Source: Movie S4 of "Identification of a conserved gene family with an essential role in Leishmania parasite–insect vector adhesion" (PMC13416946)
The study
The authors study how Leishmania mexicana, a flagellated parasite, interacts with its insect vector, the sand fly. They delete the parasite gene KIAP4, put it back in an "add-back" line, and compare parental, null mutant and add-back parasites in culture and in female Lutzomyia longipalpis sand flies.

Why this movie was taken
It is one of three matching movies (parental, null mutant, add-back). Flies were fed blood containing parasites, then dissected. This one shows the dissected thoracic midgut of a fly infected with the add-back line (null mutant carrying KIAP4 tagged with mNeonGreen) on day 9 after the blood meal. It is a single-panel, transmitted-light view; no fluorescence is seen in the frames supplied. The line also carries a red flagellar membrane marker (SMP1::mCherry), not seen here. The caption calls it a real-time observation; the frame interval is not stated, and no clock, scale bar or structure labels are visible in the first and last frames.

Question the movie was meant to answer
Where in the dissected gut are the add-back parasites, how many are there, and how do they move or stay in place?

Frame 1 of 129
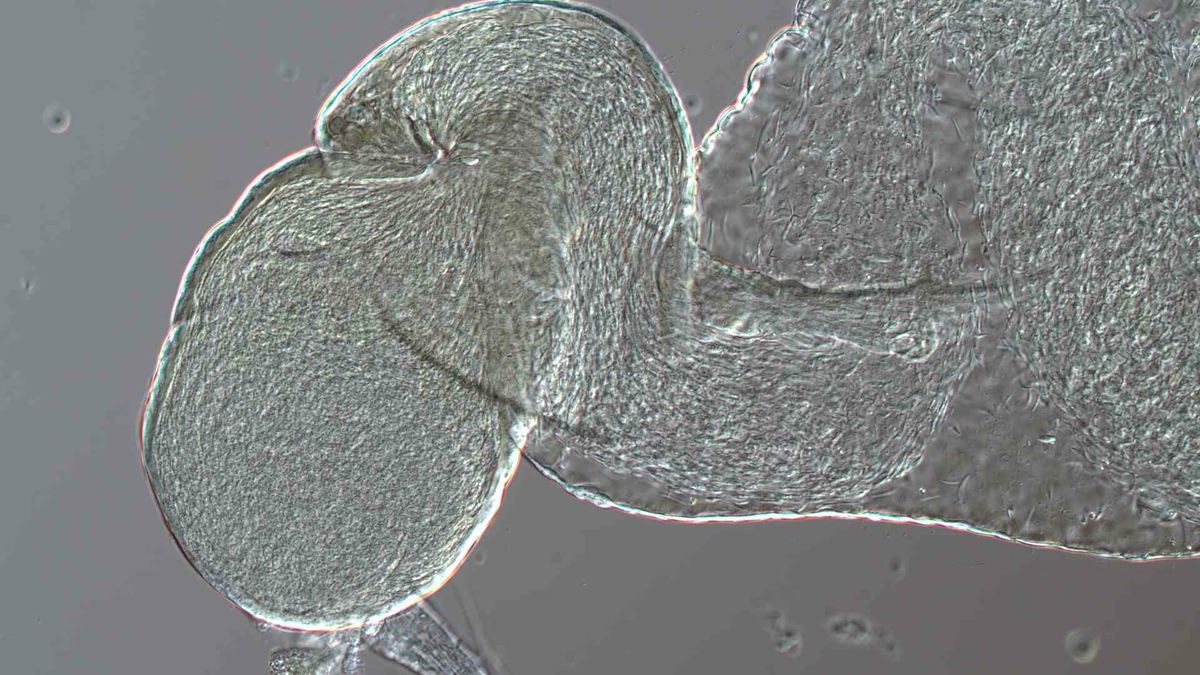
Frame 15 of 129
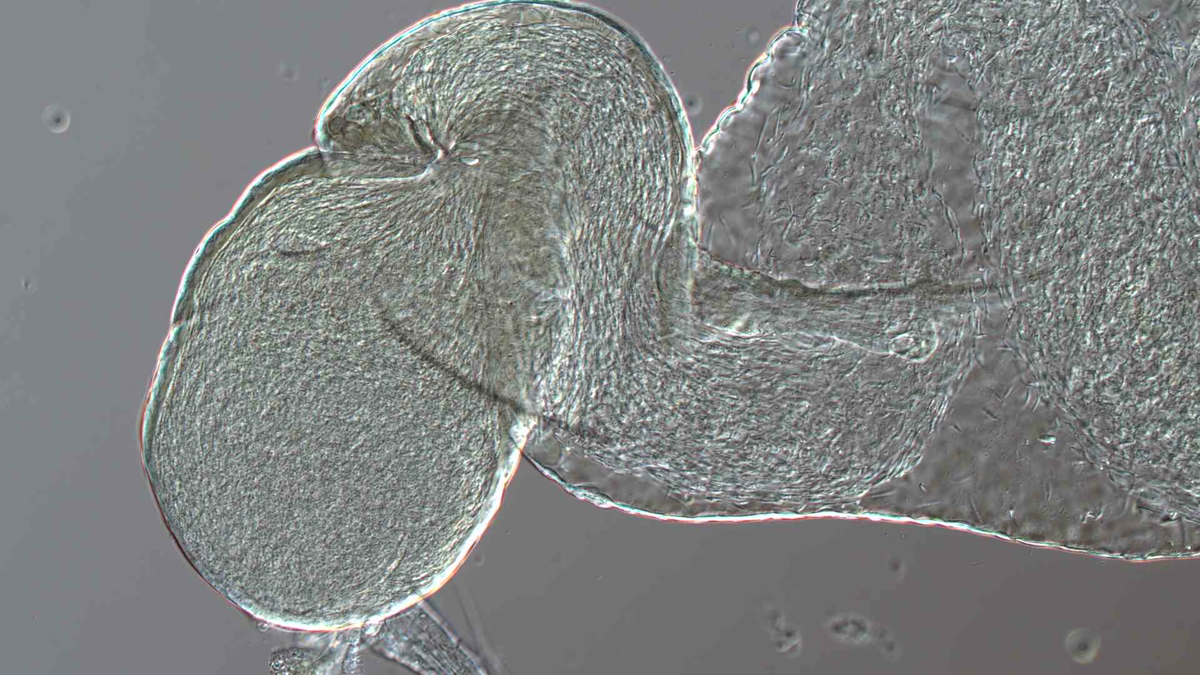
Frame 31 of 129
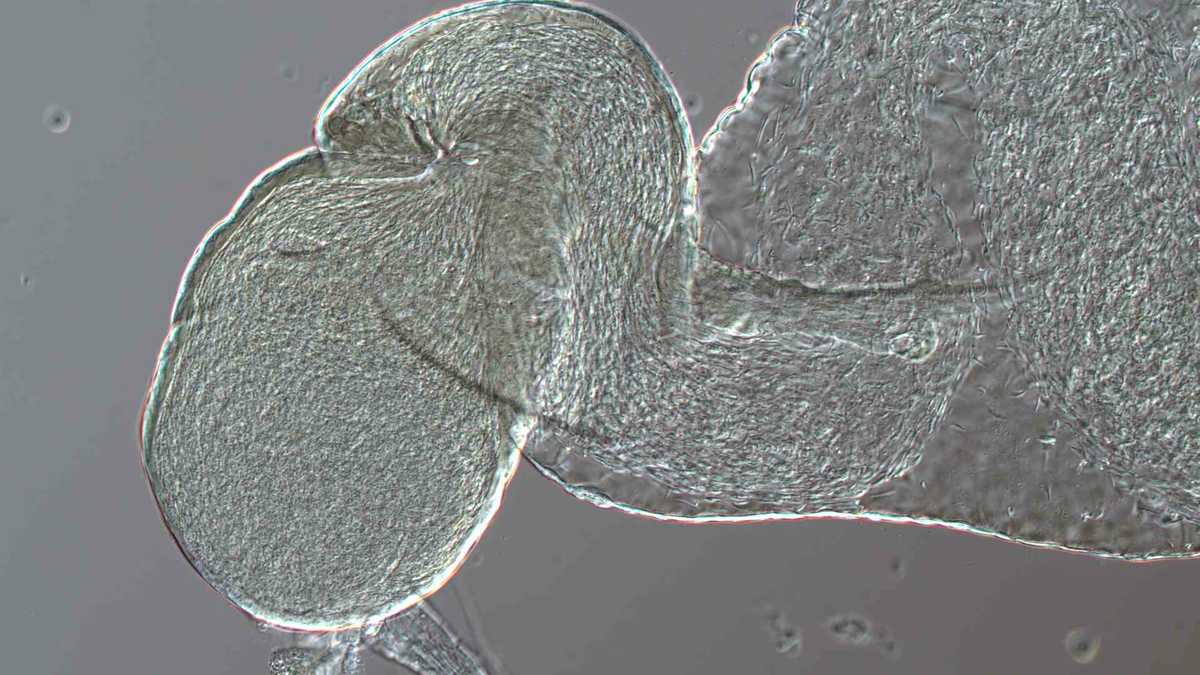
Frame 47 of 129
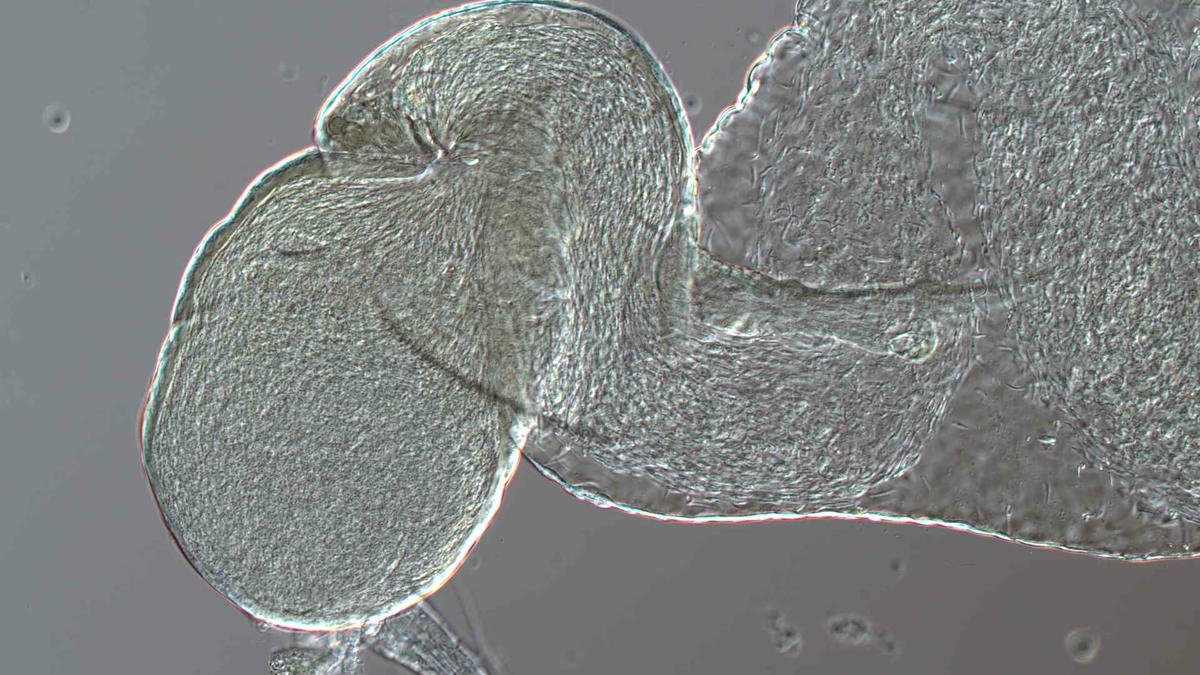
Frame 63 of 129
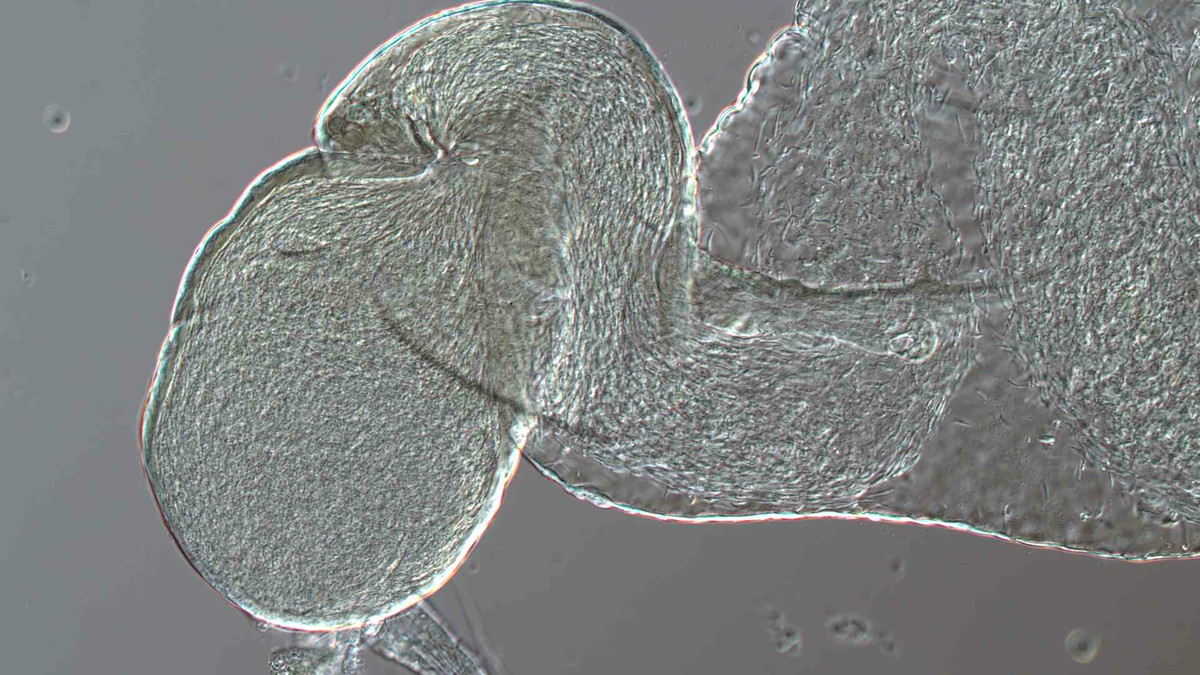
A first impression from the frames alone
Restraint of add-back parasites through the whole luminal mass, away from any visible cuticle attachment. Seen here: parasites inside the masses keep the same neighbours throughout, while cells at the borders still beat or swing. The earlier notes report parental-like pattern persistence (0.91–0.98 after 16 frames, against 0.92–0.96 parental and 0.53–0.78 null mutant); those other movies are not in these sheets. Established: KIAP1–3 act in flagellum-to-cuticle anchorage at the stomodeal valve. The unexpected part is that the difference lies in bulk luminal parasites, most of which cannot be touching valve cuticle. Inference: KIAP4-dependent anchored cells may seed or hold back a gel that then restrains unattached cells, or KIAP4 may affect gel secretion or cell-to-cell flagellar adhesion. Each line is one gut, so density, focus, frame interval or dissection could produce the same difference.

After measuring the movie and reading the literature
Restored gut parasites sit still; mutants mostly churn
In one dissected sand fly gut per line, Leishmania with normal or restored KIAP4 stayed locked beside their neighbours in dense masses while most of the KIAP4-less gut churned, a pattern already published for the sister genes KIAP1-3 and put down there to reduced secreted gel.

Late in infection, Leishmania mexicana fills the front of the sand fly gut, some cells anchor to the stomodeal valve, and a secreted gel plugs the gut. The question was whether add-back parasites, with KIAP4 restored, are held throughout the luminal mass, unlike null mutants. The limit comes first: there is one gut per line, with no gel stain, rupture or replicate for KIAP4, so cause cannot be tested here.

What is seen is clear. I measured how long local cell texture survives after removing coherent creep. After 15 frames it holds in 247 of 276 interior tiles of the add-back gut, 119 of 136 of the parental and 15 of 86 of the null. Matching tiles for contrast leaves 141 of 151, 51 of 61 and 5 of 56. Nearly all low add-back tiles lie along fluid gaps or mass borders, where cells visibly move, so that gut is alive and the measure detects motion. Frame interval cannot explain the contrast: null lumen loses about as much in one frame as add-back masses lose in 100.

Two measurements go against a simple statement. The null is patchy: 9 of 16 tiles at its anterior end and 6 of 16 at its posterior end hold pattern, and loss below 0.8 concentrates between. Valve tissue may contribute at the front. Within the null, loss also varies with texture, so packing or focus may play a part.

The likely cause is gel. Add-back masses have sharp edges standing free of the wall, and the null gut is about half as wide as the others (192-247 against 406-477 px). Equal parasite numbers per line argue against load alone, though local density was not matched and one published day-9 add-back gut is not swollen.

The source paper uses these movies for infection load and location; I found no statement on motility, gel amount or width for KIAP4. The answer is in the group's earlier paper. For KIAP1-3, parental and add-back parasites could not move freely and were embedded in gel, whereas nulls were much more motile, with little gel and narrower midguts. Bulk restraint away from the cuticle is therefore the known KIAP phenotype, seen here for a fourth gene in one gut per line.

The first reader's gel idea is reasonable but already published for the sister genes. Its alternative, KIAP4 acting on adhesion or secretion in unattached cells, has no support here. What remains new is the patchiness of one null gut, which needs replicate guts and a gel stain.

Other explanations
1. Individual differences between guts (packing, stage, squash, dissection), not genotype: about 20%. For: n = 1 per line, null patchiness, texture dependence within the null. Against: the same pattern for three sister mutants and their add-backs, movies from two infections; no difference in parasite number (n = 7 guts, P = 0.517); the difference survives contrast matching. Local cell density itself was not matched. 
2. Frame interval: under 3%. Null lumen falls to 0.92 in one frame, about what add-back masses reach in 100 (0.90-0.96); add-back gap cells lose pattern at a rate like null lumen cells. 
3. Dead or chilled add-back gut: under 3%; gap cells move. 
4. Compression, focus or static wall texture: about 5%. Cell bodies are resolved and held in the masses, but wall texture could raise values in the thick left lobe. 
5. KIAP4 acting directly on flagellar cell-to-cell adhesion or gel secretion in unattached cells: about 5%, untested. KIAP4::mNG is barely visible in the cultured promastigote shown. 
6. Crowding without gel: cannot be excluded as a part; sharp-edged masses beside open fluid suggest cohesion.
These overlap, so the figures do not sum to 100.

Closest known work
PMC11322530 (opened; Nat Commun 2024, same laboratories), nearest: KIAP1, KIAP2 and KIAP3 nulls in Lutzomyia longipalpis show the same contrast, with parental and add-back cells unable to move freely and embedded in gel, nulls much more motile, little gel, narrower guts; attributed to limited gel. Differs: another gene, and motion shown by temporal colour code. Left as new: a fourth gene, one gut per line, and a map showing that loss of restraint is regional. 
PMC8396784 (opened in passages): gel-parasite plug with a distinct edge distends the midgut; no mutants or motility. 
PMC10195081 (opened in passages): haptomonad attachment structure; no bulk restraint in passages read. 
PMC6615630, PMC1904410, PMC2722086: search listings only, not opened.

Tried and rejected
Creep artefact: rejected; 24 px search and 20 px tiles keep the ranking. Frozen or duplicate frames: none. Contrast difference between movies: rejected as the sole cause by matched tiles, but texture still correlates with loss inside the null. Frame interval and dead gut: rejected with gap cells as internal control. A raw frame-difference measure gave the same ranking but does not remove creep. Uniform null loss: rejected. Unexpectedness of bulk restraint: rejected. Searches: checks.

